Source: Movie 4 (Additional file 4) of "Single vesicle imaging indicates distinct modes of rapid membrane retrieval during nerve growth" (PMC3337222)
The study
The authors briefly label the surface membrane of single growth cones, the motile tips of extending axons, in cultured Xenopus laevis embryonic spinal neurons. They use fast live confocal imaging to study where and when surface membrane is taken back into the cell.

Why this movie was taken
It is one of a set of representative recordings of the focal dye assay; no drug treatment is stated. It is a single greyscale panel of one growth cone, with its thin finger-like filopodia and flat sheet-like lamellipodia. The signal is FM 5-95, a lipophilic membrane dye puffed from a micropipette about 100 µm ahead of the growth cone (top arrow in the first frame, which is before the pulse). The dye first labels the surface membrane, then washes off it quickly; dye trapped in internalised membrane stays bright. A yellow arrow added by the authors marks a region of interest. Confocal images at 1 frame per second; printed clock (min:s) from -00:01 to 00:27, with 00:00 the dye pulse. Scale bar 5 µm.

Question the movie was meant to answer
Where and when does dye-labelled internalised membrane appear in the growth cone, and what is the cell surface doing at those places?

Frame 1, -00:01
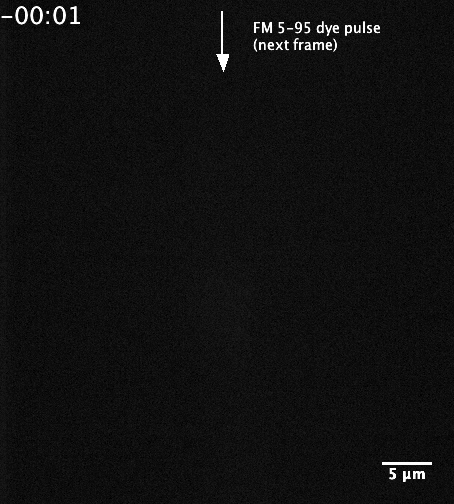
A growth cone steers and extends an embryonic spinal axon. Behind its leading edge, organelles and microtubules fill a thick central domain; ahead, actin bundles support filopodia and an actin meshwork supports thin lamellipodia. In growth cones generally, actin assembles at the edge and flows rearward, while vesicle fusion adds membrane and endocytosis retrieves it. The balance sets surface area and also relocates receptors and adhesion molecules, so where retrieval happens could influence advance, retraction and turning.

The coming pulse will put FM 5-95 into the outer leaflet of the exposed membrane, where the dye fluoresces far more strongly than in water. Because it cannot readily cross the bilayer, surface dye should wash away, while dye in membrane that has pinched off stays trapped. Signal that outlasts the wash therefore marks candidate endocytosis, although slow-clearing folds or membrane still open to the outside could mimic it at first.

For now the growth cone is essentially unlabelled. Only strong brightening reveals a faint haze, probably its thick central region with a trace of axon behind it, from autofluorescence (embryonic Xenopus neurons carry yolk) or slight residual dye. No filopodia, lamellipodia or discrete bright vesicles stand out, so later bright structures can be attributed to the pulse.

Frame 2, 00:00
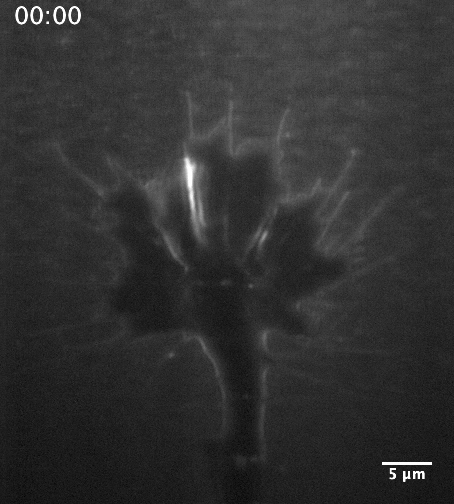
The FM 5-95 pulse has reached the growth cone and is partitioning into its exposed membrane. Dye in solution makes the surroundings glow, more strongly ahead than behind, as expected from a pipette in front. Filopodia, scalloped lamellipodial margins and the sides of the axon are now outlined, while the interior stays darker than the bath. This fits dye confined to the outside, with the cell body of the growth cone displacing it and its underside perhaps partly shielded by the substrate.

The strongest signal is a closely spaced pair of radial lines, about 8 µm long, behind the leading edge, with weaker radial streaks elsewhere in the fan. These are probably ruffles or folds, where membrane stands edge-on and layers stack within one optical section, perhaps organised along actin bundles. Retained dye cannot yet be inferred: surface and internalised membrane would both be bright now. Washout will show whether these folds release the dye or trap it.

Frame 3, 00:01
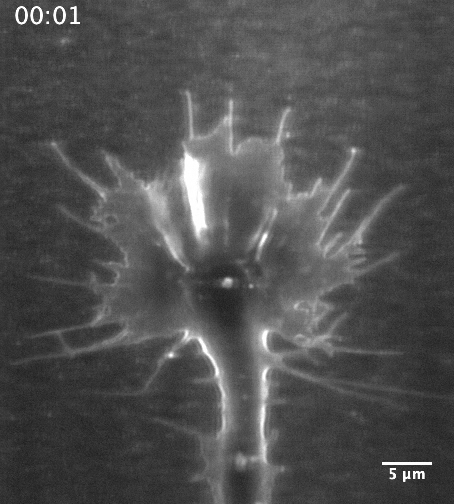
The growth cone's exposed membrane is still loading with FM 5-95. Within a second the lamellipodia have gone from darker than the bath to brighter, so their earlier darkness probably reflected incomplete labelling, perhaps including slow dye entry beneath the cell. These sheets are thin enough for both membranes to contribute to one optical section. The thick central domain stays dark, consistent with dye excluded from its cytoplasm.

Filopodia now stand out around the flanks and along the axon. Those already visible have barely moved, so the newcomers were most likely revealed by dye rather than grown. Small loops at the side margins suggest curled or ruffled edges.

The paired radial lines have become a saturated band about 1.5 µm wide, probably a ruffle or fold with much stacked membrane, though saturation may merge its layers. A central spot, faint at the pulse, has brightened. It could be an early endosome or a dye-filled surface pocket; with dye still outside, neither structure yet demonstrates uptake.

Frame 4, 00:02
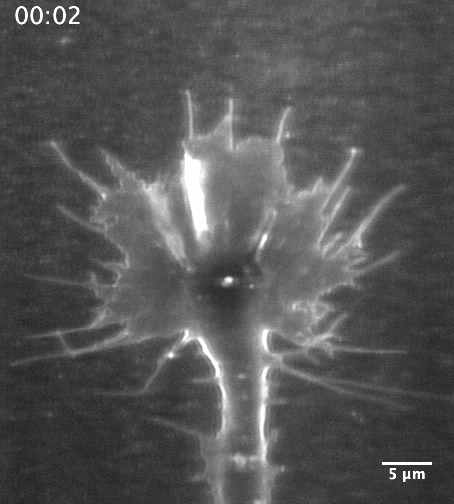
The dye front is passing over the growth cone: the surroundings ahead have begun to dim while those behind and beside the axon are still brightening. The lamellipodia brighten a little further, so FM 5-95 is still entering exposed membrane as the bath turns over, and washout has barely begun. The dark core has shrunk, with the axon neck now greyer. This is more likely dye reaching the membrane above and below the thick domain, seen as out-of-focus light, than dye entering the cytoplasm.

The surface is also moving. The radial fold beside the saturated band has changed from a thin line at its inner end to a broader, feathery strip, as if a ruffle were tilting or spreading, probably driven by its actin. Curled margins on the opposite rear flank have rearranged too, while most filopodia have hardly moved. The saturated band itself is nearly unchanged.

The central spot is brighter and slightly elongated, but in the same place. Continued loading of a surface pocket would do this as readily as endocytosis, so uptake remains unproven until the surface label washes off.

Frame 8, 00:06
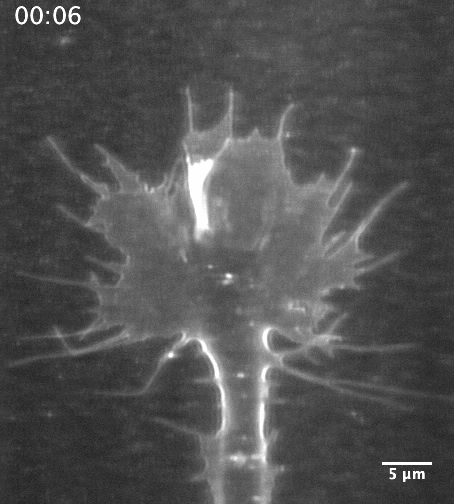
The growth cone is sorting its dye-bright folds: most are vanishing while the saturated one persists and reshapes. The feathery neighbouring fold and the short streak on the other side of the fan have nearly merged into a lamellipodium that remains labelled. This suggests that they flattened back into the surface, since washout alone should also dim the sheet. Where the feathery fold met the margin, a pair of short looped strands has come into view by 00:05–00:06, probably the bases of filopodia rising beside the large fold.

The saturated fold instead changes from a straight bar to a funnel. Its outer end draws back slightly and widens, and from 00:05 a fine line joins it to the base of a leading filopodium. Probably an actin-supported ruffle is being gathered or closing over, perhaps along that filopodium's bundle. Trapped dye would explain its persistence, but so would a deep fold still open to the bath.

The central spot resolves into two adjacent puncta, and a smaller one appears just ahead of them at 00:05. In the axon neck another spot, weak at 00:02, is now sharp and stays in place. These may be endosomes, either newly formed or moved into focus. The core is still greying, consistent with continued labelling of the membrane above and below it.

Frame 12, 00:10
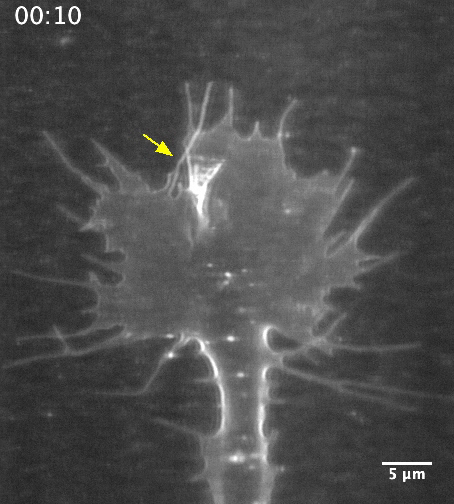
The growth cone is opening out its most heavily labelled fold rather than simply closing it. The saturated funnel spreads into two diverging arms with fine strands bridging them, while its inner stem narrows and dims. The lamellipodium around it loses far less signal, so neither bleaching nor general washout explains the loss. The stacked membrane is probably unfolding or settling onto the sheet, and the strands may be leftover pleats or membrane tubules. This weakens my earlier suggestion of closure, though the bright junction where the arms meet could still hold trapped dye.

Beside it, at the arrow, the looped strands turn out to be the base of a filopodium about 12 µm long, which comes into view between 00:06 and 00:09 along its whole outer length at once. That is too fast for actin-driven growth, so it probably swung down into focus. It now lies across the front lamellipodium and crosses a leading filopodium, so two parts of the cell's own surface may be touching there.

The central puncta persist almost in place, joined by a weaker neighbour. At the entrance to the axon neck a second bright punctum reaches full brightness between 00:06 and 00:08 with no visible track, and one in the opposite lamellipodium strengthens from 00:08. These are candidate endosomes, but arrival from another focal plane remains possible.

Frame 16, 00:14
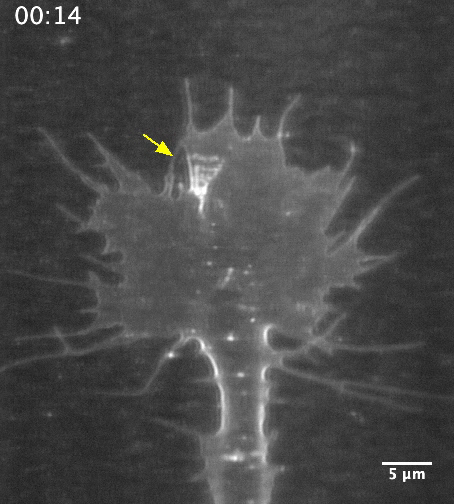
The growth cone is taking its fold apart, and possibly internalising some of it. The fold's inner stem thins and shortens by about 1 µm. A small punctum that had shown at the stem's inner corner since about 00:08 is left isolated as the stem withdraws, and at 00:13 a second appears about 2 µm farther back. Both stay nearly in place, which fits vesicles or tubule fragments pinched off from the stem, though membrane beads left on the surface would look similar. The front of the fold now forms a ladder of strands running across the fan, probably pleats or tubules still holding dye while the surrounding sheet slowly dims; stationary puncta look stretched in the same direction, so some strands may be rows of beads.

The filopodium at the arrow sweeps sideways and by 00:13 lies along its neighbour. One second later its outer 8 µm or so is gone, leaving faint strands at the base. Such mobility suggests it was not attached to the substrate and lifted out of focus, supporting my earlier view of its appearance; retraction over that length in a second is unlikely.

In the central domain, the two adjacent puncta become one short rod about 2 µm long by 00:12, perhaps a tubular endosome, and more puncta gather around it.

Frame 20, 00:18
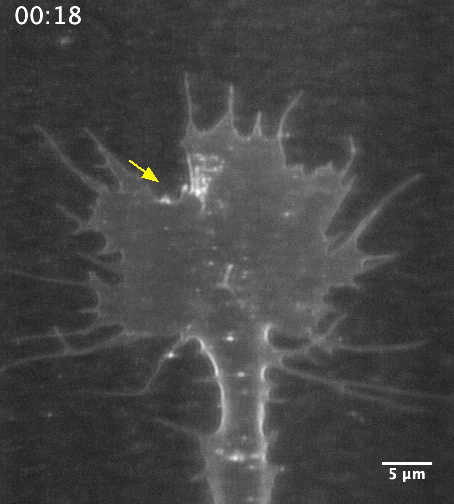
The growth cone loses the filopodium at the arrow from view and gathers dye-labelled membrane at its base. The remaining strands, about 4 µm long and already faint at 00:14, are blurred stubs at 00:15 and a low mound by 00:16. The mound's bright core then intensifies and stays put through 00:18. Because the outer length vanished within a second and the stubs blurred as they shortened, the filopodium is probably rearing up out of focus, with its base seen nearly end-on so that its membrane stacks into a bright spot. Retraction or buckling into a crumpled base remains possible, but at well over 1 µm/s it would outpace typical retrograde actin flow. Either way, signal in the mound does not yet show uptake, since an open fold would look as bright.

Beside it, a short stub curls toward the large fold and gains a bright tip. The fold's cross-strands break into beads and shorter segments, consistent with tubules or pleats fragmenting, though scission is not resolved.

A faint punctum appears about 3 µm behind the mound at 00:16 and persists, making it a candidate endosome. The central rod gains a foot at its rear, perhaps a branching tubule.

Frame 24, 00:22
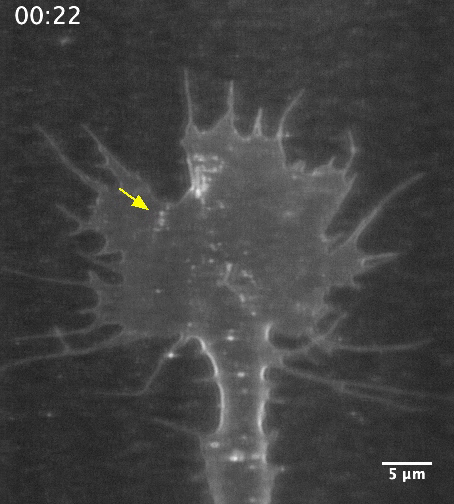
The growth cone lays its upturned protrusion back over its own lamellipodium, and the labelled membrane there starts breaking up. The bright mound at the edge persists through 00:20. One second later it is gone, and a tapering, beaded streak about 4 µm long lies behind a margin that has hardly moved. Typical retrograde flow could not do this so quickly, so the protrusion probably toppled onto the upper surface. The streak is only about a third of the filopodium's earlier length, so the rest may lie out of focus or may have collapsed.

By 00:22 the streak's tail fades, leaving puncta about 1–2 µm behind the edge where none stood at 00:20. Contact between filopodium and lamellipodium may have triggered uptake of the touching membrane. In an unlabelled companion recording from the same study, a filopodium lying along a lamellipodium also vanishes over part of its length within two seconds. Surface beading or the tail lifting out of focus would look alike; lasting signal would favour uptake.

The curled neighbour has merged into the large fold's edge by 00:19. In the central domain, the rod's foot extends by 00:20 into a thin diagonal limb about 2 µm long, with puncta at and beyond its end, probably a lengthening tubule.

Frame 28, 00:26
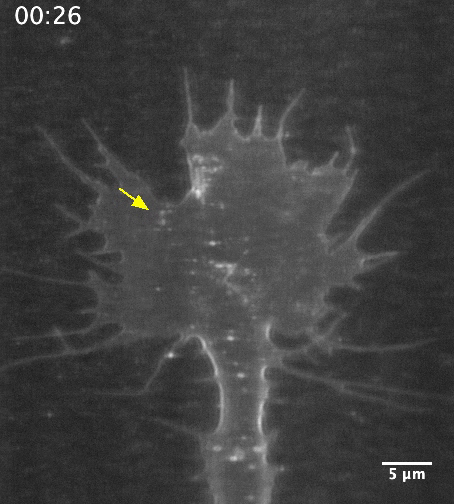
The growth cone leaves a small cluster of dye-labelled puncta where its filopodium folded over its lamellipodium. At the arrow they stay 1–2 µm behind a still margin, losing roughly a fifth of their brightness. Outlasting the streak by four seconds favours uptake over passing surface beads, though beads stuck to the surface remain possible. The large fold's strands hardly change, so its disassembly has slowed.

The central domain is more active. A punctum ahead of the rod brightens sharply at 00:23, beside a few faint spots present a second earlier, and then stays in place. It probably came into focus or gathered membrane that was already labelled, rather than being a newly formed vesicle. The rod and its diagonal limb now form one bent line about 5 µm long, strengthening the case for a continuous tubule. At 00:25 a bright crossbar about 3 µm long appears at its front, then shortens. This could be a mobile tubular endosome, but a rapidly moving vesicle smeared during scanning could look similar.

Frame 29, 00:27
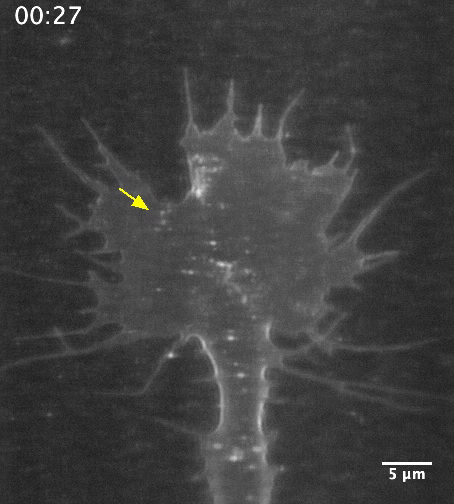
The growth cone keeps dye-labelled membrane at the same sites while its tubular compartment goes on changing shape. In the central domain, the bent tubule's diagonal limb looks patchier and its rear end brightens into a punctum. That could be labelled membrane gathering into a bead or the tubule tilting in focus, and fission is not resolved. On the opposite side of the crossbar, a faint spot becomes a short bright streak within a second, probably a moving endosome or one entering focus.

At the arrow, the puncta remain 1–2 µm behind a still margin, about six seconds after the protrusion folded back. The large fold's strands also persist, as do the puncta in the axon neck. Retained label thus appears both near the edge, where surface folds collapsed, and centrally, where no such collapse was seen. Local uptake fits both, but the sheet and axon edges are still labelled, so surface-connected membrane cannot be fully excluded.

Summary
The growth cone balances membrane addition against retrieval while actin reshapes its edge. FM 5-95 labels exposed membrane, so signal outlasting washout marks candidate endosomes. At 00:00–00:02 the dye outlined lamellipodia, filopodia and axon, and was brightest in a radial fold, probably a ruffle. Most folds flattened by 00:06. The largest became a funnel, opened into bridged arms by 00:10, then broke into strands and beads that persisted to 00:27. Beside it, a filopodium about 12 µm long came into view at 00:06–00:09, lay across the front lamellipodium, swept against its neighbour by 00:13 and lost its outer length within the next second. Its base became a bright mound by 00:16, which gave way at 00:21 to a beaded streak behind the margin, probably because the filopodium tilted up and toppled back onto the lamellipodium. Puncta remained there to 00:27. Meanwhile a central spot, seen from the pulse onward, split into puncta, became a short rod by 00:12 and then a bent, changing tubule-like structure, while puncta in the axon neck stayed almost still. Much of this retained label is probably internalised membrane, though scission was never resolved.

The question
Partly. Candidate internalised membrane appears in two settings. Near the leading edge it follows surface collapse or self-contact: strands and beads remain where the large fold came apart (00:10–00:27), and new puncta remain 1–2 µm behind the margin where the filopodium folded over the lamellipodium (00:21–00:27). This suggests local retrieval from collapsing folds and where a filopodium touches a lamellipodium. Companion recordings from the study show radial ridges breaking into puncta in the same way, and filopodia vanishing where they lie along a lamellipodium. In the central domain, puncta resolve by 00:06, a rod by 00:12 and a branched or bent tubule by 00:20, with no collapse visible above them. One axon-neck punctum is present from 00:02 and another from 00:08. Timing of uptake is uncertain because the surface keeps much of its label: overall cell signal falls only about a third by 00:27, less than in two companion recordings, and some dye stays stuck to the substrate. Open folds or beads could therefore mimic endosomes. Contact itself is inferred from overlap in one focal plane, and one growth cone cannot establish how general this is.

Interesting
1. The central spot is faintly labelled at the pulse and bright by 00:02. It could be a surface pocket connected to the bath, or a site of very fast uptake. I am unsure. A membrane-impermeant quencher added seconds later would dim only a pocket still open to the bath.

2. While one filopodium is lost, several others lengthen: one at the front and one on the flank by roughly 2–3 µm between 00:02 and 00:27, about 0.1 µm/s, a plausible rate for actin assembly. Retrieved membrane might offset or supply this growth. The lengthening is fairly clear, the link speculative. Imaging vesicle fusion with a pH-sensitive VAMP reporter, with and without blocking endocytosis, would test it.

3. Axon-neck puncta barely move once visible, one from 00:02 and one from 00:08, while the central tubule remodels. The second reached full brightness in about two seconds with no visible track. They may be tethered endosomes or stable membrane invaginations. Their immobility is clear, their identity is not. Rab5, clathrin and microtubule markers, followed by electron microscopy of the same cell, could identify them.

